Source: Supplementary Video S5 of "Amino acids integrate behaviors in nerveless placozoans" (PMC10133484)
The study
The authors make time-lapse recordings of Trichoplax adhaerens (clonal Grell's strain H1), a flat marine animal without neurons or muscles that glides on ventral cilia. They track locomotion and feeding and test how salt composition, amino acids and ATP affect them.

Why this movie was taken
High magnesium is used in animals with nervous systems to suppress action potentials and chemical transmission. Several freely behaving animals are filmed together in a dish, first in normal artificial seawater (48 mM MgCl2), then after an equal volume of high-magnesium seawater is added to reach 200 mM MgCl2, with sodium lowered to compensate. There is no fluorescent marker: side light on a black background makes the animals look pale. Animals are roughly 0.5 mm across. 10X magnification, played at 600X real speed; photos in the study were taken every 10 or 30 s (which applies here is not stated). No clock, scale bar or label is visible in the two frames supplied; the time of addition is not given.

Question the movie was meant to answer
Does raising magnesium change the animals' movement or shape, and if so, how and how soon?

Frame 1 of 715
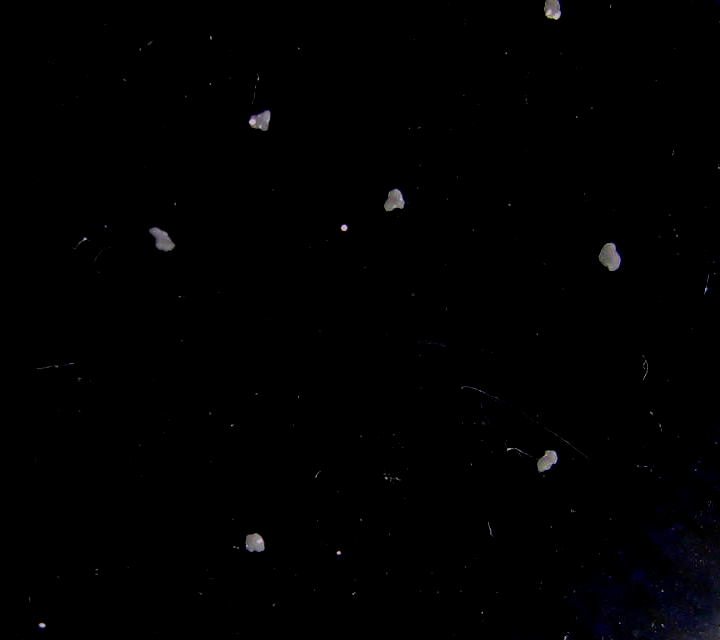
Seven Trichoplax lie well apart on the dish floor, each a thin plate of cells without neurons, muscles or a fixed body axis. From other work, a ciliated lower epithelium carries the animal and digests algae beneath it, a thin contractile upper epithelium covers it, and branched fibre cells lie between. Beating ventral cilia, with secreted mucus giving adhesion and traction, drive gliding (PMC6737977), while contraction and relaxation of the epithelia probably reshape the plate; fibre cells may help, but that is undemonstrated (PMC8639732). Secretory cells release peptides, one type of which arrests ciliary beating (PMC5612019), so coordination probably relies partly on chemical signals.

The experiment tests that control. Magnesium blocks many calcium channels and some glutamate receptors and can suppress calcium-triggered secretion, so raising it might slow gliding, disrupt coordination or change body tension. Because sodium is lowered too, a response would not by itself identify magnesium's target.

For now the animals appear flattened, with irregular outlines: some are lobed or notched, one is elongated, and others are more compact. Such variety fits plates whose margins extend and retract independently, and probably represents the normal-seawater baseline. A single frame cannot show whether they are gliding. Bright patches at the upper-left animal's margin are probably thicker or folded tissue. Small round bodies lying free of the animals cannot be identified.

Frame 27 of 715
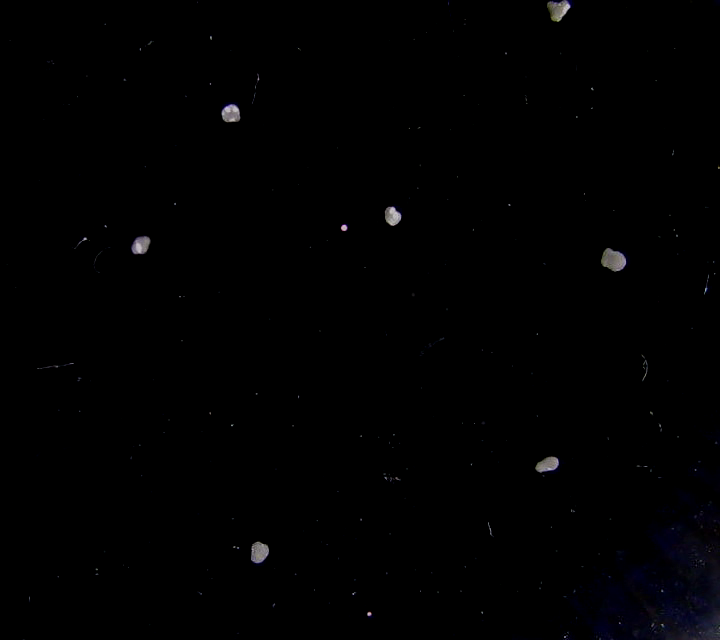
The animals glide and reshape independently. The two on the left travel about a body length, while the right-hand one stays almost in place yet changes outline. Their separate headings over an unmoving dish floor argue against a shared current and fit ventral cilia driving each plate. In animals that barely move, beating direction probably differs across the plate, so displacement stays small.

Contraction and relaxation probably deform the plates as they move: the upper-left animal stretches into a narrow band, then rounds up, and the left and central animals become more compact. These three show pale patches, perhaps where tissue thickens or folds and scatters more light.

The lower-right animal remains elongated, and there is no shared arrest or flattening. This fits baseline behaviour, although the magnesium addition is unmarked. One tiny round body stays put while another travels steadily, either drifting or swimming.

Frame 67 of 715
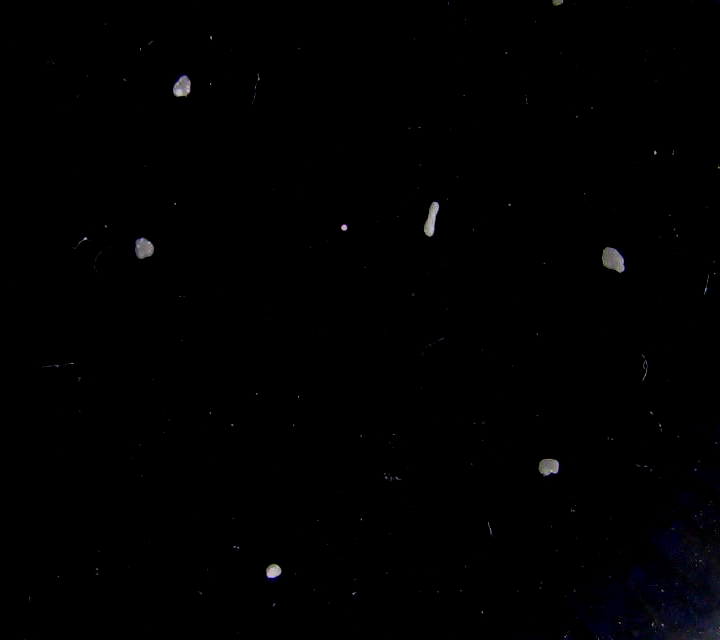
The animals still control movement and shape separately, which fits continued baseline behaviour. The upper-left plate glides just over two body lengths away from the others, and the top animal slips almost out of view. The left, right and lower-right animals hardly travel, yet keep remodelling their margins. Ventral cilia are probably pulling in a common direction in the travelling plates and in conflicting directions in the others.

The central animal glides away from the stationary round body, stretches into a curved band, shortens, then lengthens into a narrow, slightly dumbbell-shaped strip. Its ends may be gliding in opposing directions while its sides contract; early fission is possible, but there is no separation. The bottom animal instead shrinks in outline and brightens as it moves off, suggesting contraction or folding into a thicker body. The lower-right animal's elongation proves reversible, as it becomes compact. Without a shared onset, these changes cannot be assigned to magnesium.

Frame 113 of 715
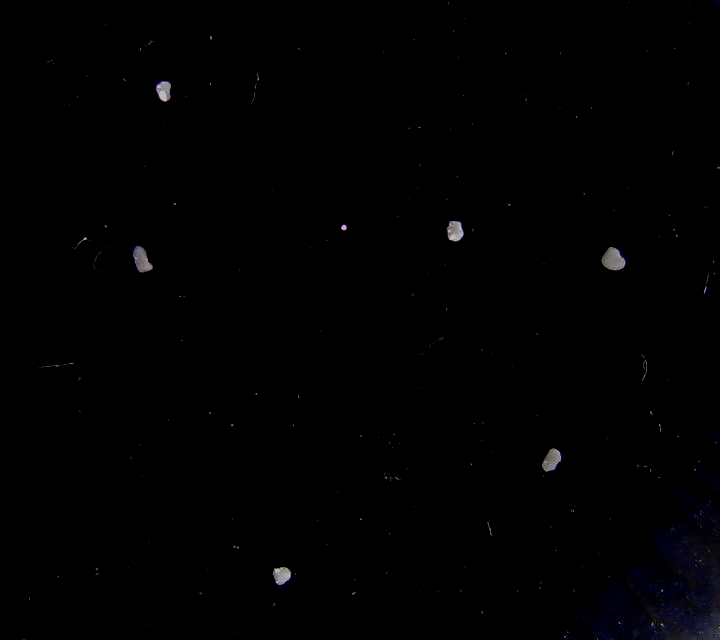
The animals mostly remodel in place rather than travel: none of the six that stay in view ends more than about one and a half body lengths from its start. The upper-left animal draws into a small, bright, nearly round body, holds it for several frames, then reopens into lobes. At either possible frame interval that lasts minutes. In other work single upper-epithelial cells contract within seconds, so this is probably sustained contraction or folding of the whole plate, later relaxed. The bottom animal likewise partly respreads, so its compaction was reversible.

The central animal ends its stretched state: one end broadens, the other narrows to an arm that is drawn in, and the body becomes compact. This weakens the fission reading and fits one end's cilia or contraction winning over the other.

The left animal elongates and the lower-right one alternates shapes, each on its own schedule. Travel may be declining, but without a shared onset magnesium cannot be blamed.

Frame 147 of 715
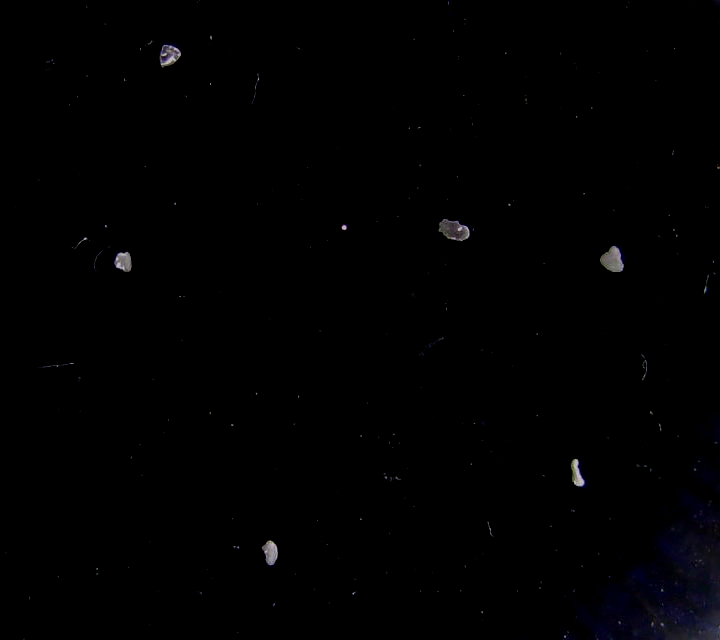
The central plate now appears to spread and thin: its compact, pale body opens between frames 124 and 130 into a wider, translucent sheet with a bright rim, and stays that way. At either possible photo interval, the change took at most a few minutes. Probably contraction relaxed across the upper epithelium, leaving thinner tissue that scatters less light; a plate curled into a cup could look similar. The upper-left animal opens into a similar dark-centred form only near the end.

Meanwhile the lower-right animal does the reverse, pinching into a brief dumbbell and then a narrow, bright strip, probably by contraction or lateral folding. It remains whole. The upper-left animal also glides about one and a half body lengths, while the left, bottom and lower-right ones travel roughly one, so the earlier hint of declining travel weakens. The right animal mostly reshapes its margin.

Two similar openings could be an early magnesium response, but their staggered timing and the lower-right animal's opposite change leave ordinary shape cycling equally plausible.

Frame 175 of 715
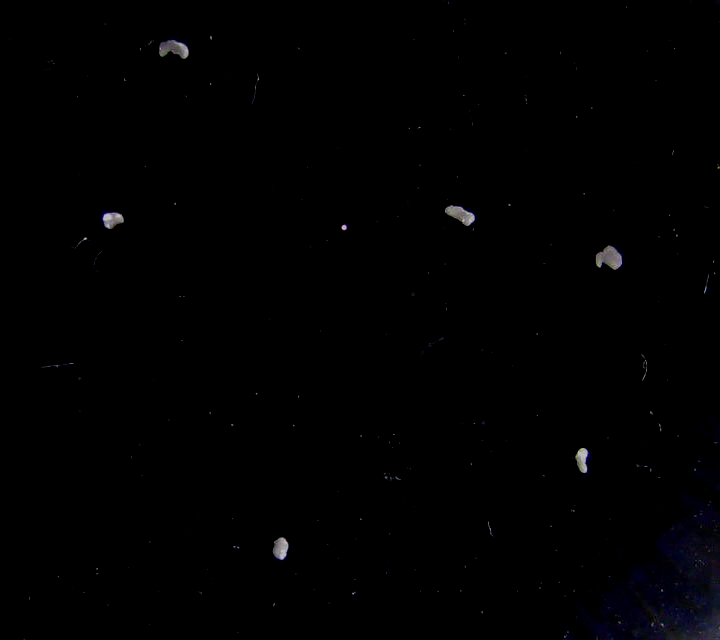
The thin, open state proves reversible, which weakens its reading as an early magnesium response. The central plate draws in from a translucent sheet to a pale curved band by frame 161, and the upper-left one follows, becoming a narrow bar by frame 170 and then an arch. Renewed contraction of the upper epithelium and fibre cells probably gathers the tissue, though unfolding of a cupped plate remains possible.

The left animal glides steadily for about two body lengths, reshaping as it goes. If it is 0.5 mm across, that is roughly 1–4 µm/s at the two possible photo intervals, so its ventral cilia still produce coordinated thrust. The right animal stays put, rounding into a disc and then forming a deep notch, which suggests its margin is pulled locally.

The bottom animal briefly compacts and reopens, while the lower-right one holds its narrow strip until about frame 170, then shortens and broadens. This separate timing still fits ordinary shape cycling, with no shared response to magnesium visible.

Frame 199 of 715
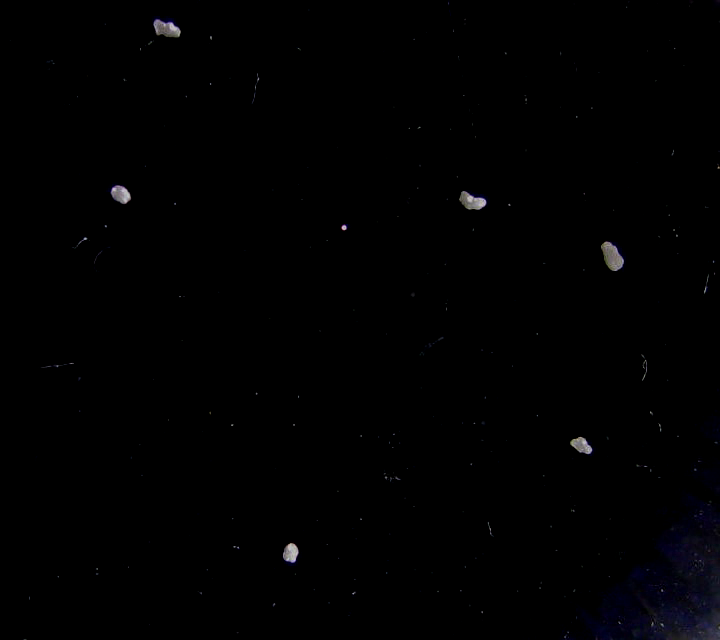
The right animal reshapes through its margin while barely travelling. The arm beside its notch swings round the body by frame 179 and merges into a tapering end by frame 183. A brief pointed corner follows, gone by frame 191, then the plate curves and straightens. Ventral cilia probably pull separate margin regions in different directions, with contraction drawing projections back in. The corner may be a point of adhesion to the dish that then lets go, but the contact surface is hidden.

The upper-left animal also shifts its bend, extending first one end of its arch, then the other, before becoming lobed. The central and lower-right strips shorten and develop bright patches, consistent with contraction or folding thickening the tissue. The bottom animal stays compact.

The left animal rounds up yet glides just over a body length, so compaction does not stop ciliary thrust; the others cover less. Four animals shift toward the same side, but by unequal distances and on differing paths, which still suggests self-propulsion. No shared onset identifies a magnesium response.

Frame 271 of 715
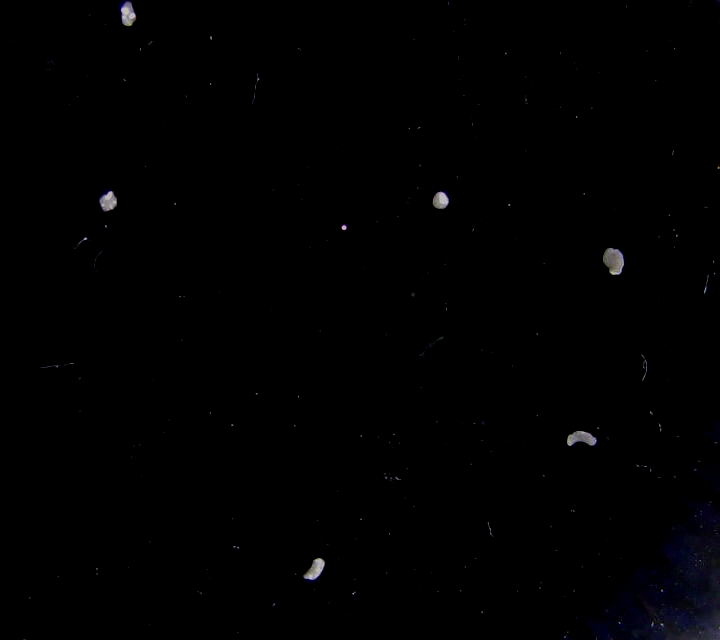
The left animal reverses course, as a plate with no fixed front can. It glides about one body length toward the dish centre by frame 235, then travels nearly two back and past its start, reshaping throughout. Probably the ventral cilia switch their common beat direction across the sheet; how they are re-aligned is not visible. The central animal also reverses a short outward move and glides about two body lengths before becoming small, bright and nearly round. The right and lower-right animals stay put, arguing against a current.

The lower-right plate now goes through the open, dark-centred form, spreading by frame 211, holding to 223, then gathering into a smooth arch by 271. The upper-left one opens later, around 235–247, and is compact again by 271. Since this form has now recurred and reversed in several animals at different times, it fits a normal contraction–relaxation or cupping cycle better than a magnesium effect. The bottom animal moves about one body length and stays compact. Gliding and remodelling both persist, with no shared onset.

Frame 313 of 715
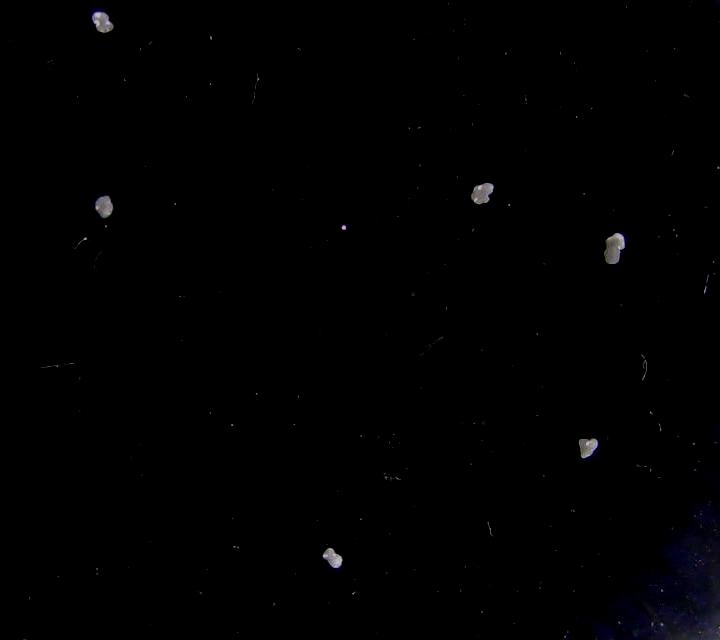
The animals keep alternating extension and contraction without losing propulsion. The central animal stays small and bright at first, then opens into a lobed plate with separate pale patches by frame 306. Most of its roughly two-body-length glide comes after frame 299, as it spreads. Relaxation probably unfolds the plate and returns more ciliated lower epithelium to the dish, although compact animals have also glided, so spreading aids thrust rather than being required for it.

The lower-right animal breaks its arch into a three-armed form by frame 292, stretches into a narrow strip, then collapses into a compact body between frames 306 and 313, one to a few minutes. The animal nearest the top edge goes through a similar strip and shortens too. Neither divides, which fits reversible pulling between margin regions. The right animal repeatedly pinches at its notch but hardly travels, while the left one moves briefly and returns. Speeds and shapes still differ between animals, so no common magnesium response is visible.

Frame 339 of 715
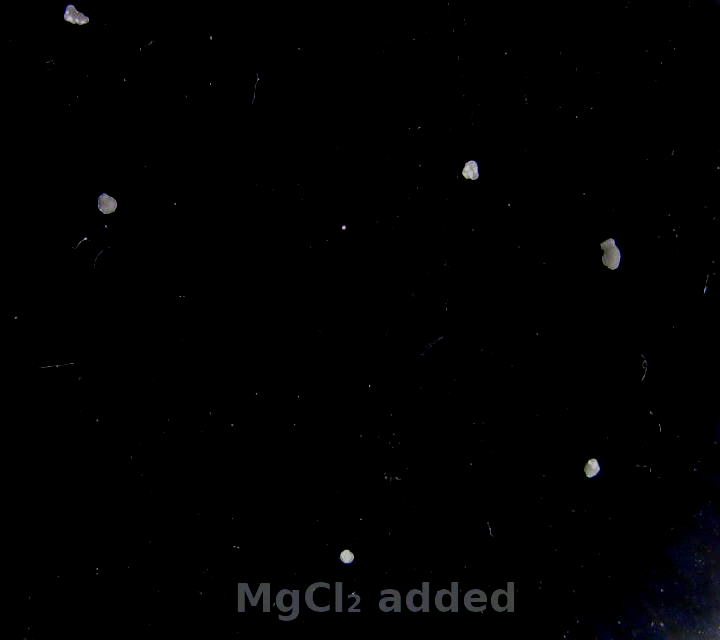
The animals keep cycling as before while an "MgCl₂ added" caption begins to fade in between frames 330 and 335. The caption announces the treatment but does not show the moment of it: the dish and the stationary round body are undisturbed, and the animals show no shared change.

The compact shapes at the caption are not clearly a response, because contraction began first. The bottom animal is bright and rounded by frame 326, and by 339 it is nearly a disc. The lower-right one extends a strip around 322 and draws it in by 326. The central animal is already shortening from an arch at 330, then becomes a bright, round body by 335. Their upper epithelia are probably tightening or folding these plates, as before.

The right animal loses its deep notch between 330 and 335, but stays elongated, and the left one remains broad and paler. The upper-left animal still moves between 335 and 339, so ciliary drive persists. Either the high-magnesium seawater has not yet arrived or it has had at most a few minutes to act.

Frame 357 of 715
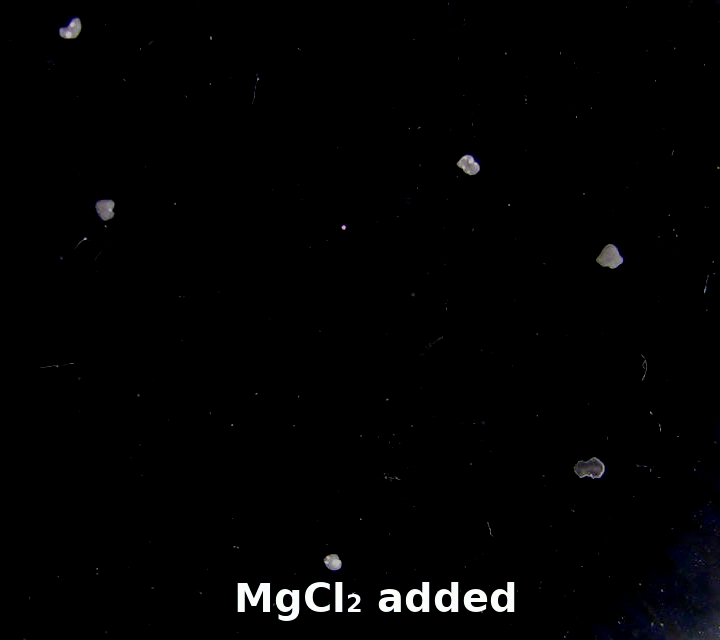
The animals keep cycling between contraction and relaxation, each on its own schedule, so no magnesium response is evident. The bottom animal's near-disc loosens into lobes by frame 345, stretches while gliding most of a body length, then is compact again by 357. The lower-right animal stays compact until about 348, becomes lobed, and opens between 351 and 355 into a wide, dark-centred sheet with a bright rim, about doubling its area. This repeats the form seen before the caption, probably as upper-epithelial tension eases or the plate cups.

The left animal lengthens along one axis, then across it, before rounding up, while the right one broadens almost in place. Contractility and ciliary thrust therefore persist.

The caption fades in gradually, reaching full strength only around 354–357, and the stationary round body stays put, although adding an equal volume of seawater would probably stir the dish. The animals may still be in normal seawater.

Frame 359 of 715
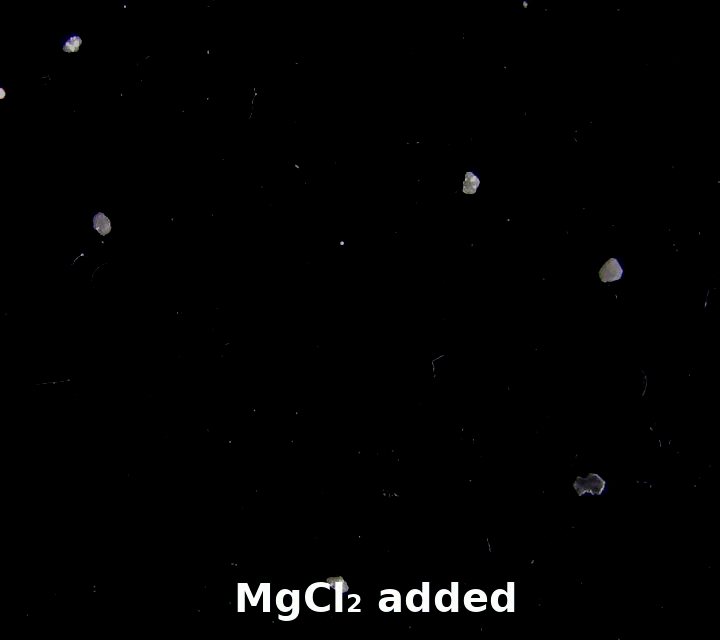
The addition very probably happens now: the whole dish, including the formerly fixed round body, jumps between frames 357 and 359, the lighting changes, and some loose debris is rearranged, as handling and stirring would cause. The baseline can therefore be taken up to frame 357. The six animals followed so far keep nearly the same places relative to the dish, so their lower epithelia probably still hold the substrate. A bright round body appears at the left edge, perhaps an animal or something displaced by the flow.

Only the upper-left plate clearly contracts across the jump: its bent outline draws into a patchy, rounder body and loses about a quarter of its area, far more than any baseline step between neighbouring frames. Its epithelia probably tighten in response to stirring or to the new seawater. The right plate becomes slightly more faceted and the lower-right sheet's lobed margin more angular, but both keep their spread area. The central plate was already lumpy, and the left one just loses a notch. At the photo interval this spans about 20–60 seconds, or longer if filming paused for the addition. Mechanical disturbance, magnesium, lowered sodium or a brief osmotic change could each act; persistence will help separate them.

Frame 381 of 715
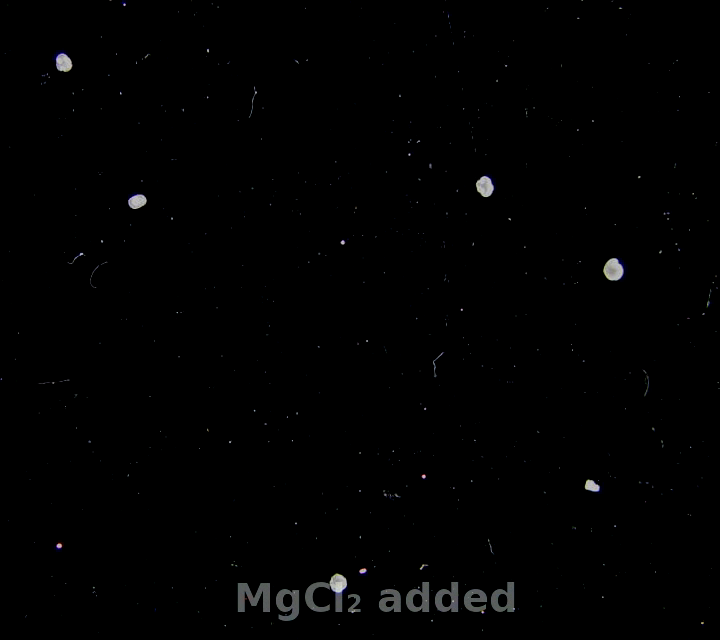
The plates now draw in their projections one after another, until by frame 381, about 4–11 minutes after the disturbance, no broad sheet, band or strip remains in view. The left plate narrows from about frame 363, the right one rounds from a broad oval into a disc between 367 and 373, and the lower-right sheet, with its jagged margin, folds or contracts between 367 and 377 to well under half its open area. The left and upper-left plates are about a fifth and a seventh smaller than their baseline size and the lower-right one about half its baseline size, whereas the central and right ones have mainly rounded up. The lighting brightened after the jump, so their paler look does not prove thickening, but brighter light would not shrink an outline.

Ciliary gliding survives. The left animal pinches into two lobes around 370, rounds up, and travels almost two body lengths; the upper-left one covers almost one. Streaks and then drifting tiny bodies show flow, but the left animal first moves against the drift, so it is propelling itself. The new seawater may be shifting the balance toward contraction, though stirring, lowered sodium, osmotic change and ordinary cycling remain possible. The bright body at the left edge soon vanished, so it was probably transient material.

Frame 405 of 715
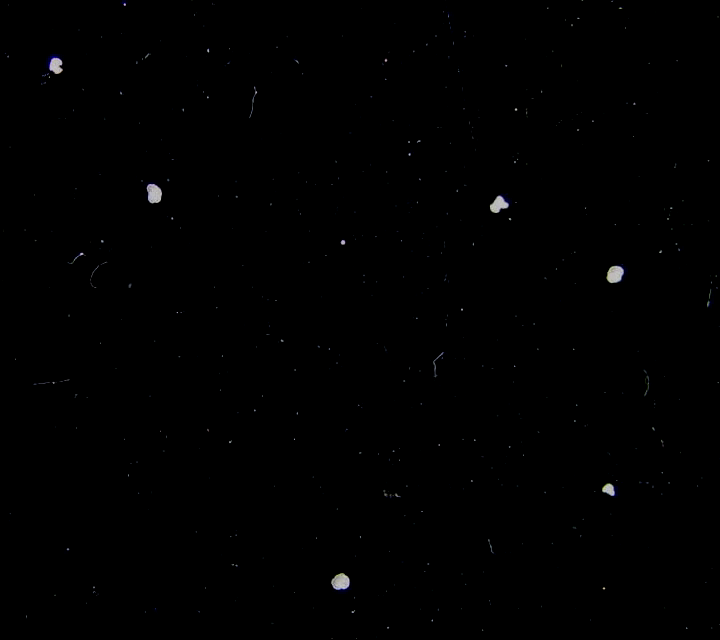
Under the new seawater contraction deepens: this interval brings the clearest shrinkage for several plates. The right animal closes its notch into a disc, then loses about a third of its area between roughly frames 389 and 401. The central animal goes from its ordinary baseline size to about three quarters of it, pinching into bright lobes, and the upper-left one falls to about 70% and the lower-right one to under half. The left one is reduced less and the bottom one not at all. The upper epithelium, perhaps with the lower one, probably tightens over minutes rather than in one jolt, making simple stirring a weaker explanation. None of the six reopens into a broad sheet, band or strip.

Travel now seems to be fading too. The left, central and lower-right animals each cover about half to one body length, but mostly before frame 393; after that none moves more than about a quarter of a length. Ventral cilia may be beating less or in conflicting directions, or contraction may leave less ciliated epithelium on the dish. Baseline animals also paused, so this needs to last. Tiny bodies still drift along one line, opposite or across most animals' paths, so the earlier travel was self-propelled. Magnesium, sodium and osmotic effects remain unseparated.

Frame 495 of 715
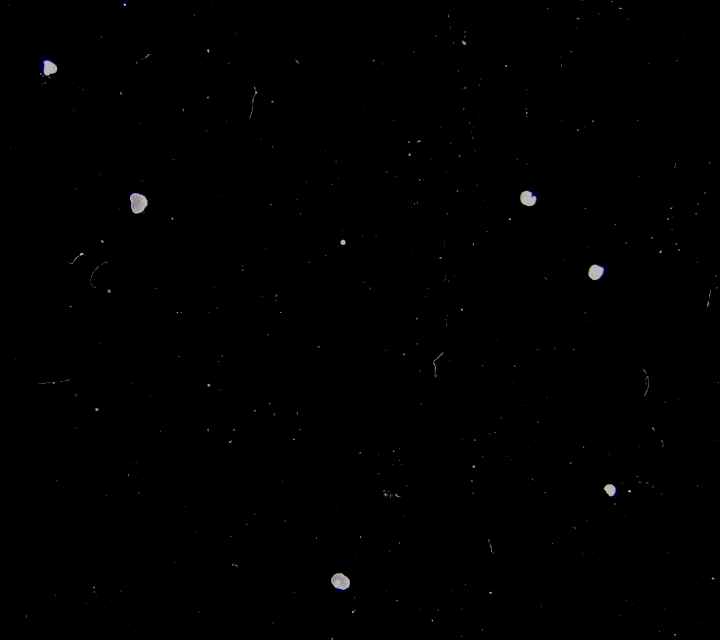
Most animals hold their contraction for another 15–45 minutes while gliding fades progressively. The right plate folds into a C, then closes its notch and rounds up by 495 at little more than half its baseline area; the lower-right one stays near half and the upper-left and central ones near 70%. The bottom plate stays near its baseline size, and the left one regains it, perhaps by early relaxation. At each sampled moment all six remain compact; none resumes the broad sheet or strip of the baseline. Such persistence makes lingering disturbance from stirring unlikely.

The central animal creeps just over one body length and the left and right ones just under one, mostly before 435 and 465 respectively, while the others hardly travel. In the last third of the interval none moves more than about a fifth of a length. Ventral cilia therefore still drove slow gliding at first, but net thrust keeps falling. The left plate has slowed although it has regained its area, so contraction alone does not explain the loss of travel.

High magnesium evidently does not act as a simple relaxant here. It might block calcium-triggered secretion of peptides that balance contraction or of the mucus that gives traction; lowered sodium or osmotic stress remain alternatives.

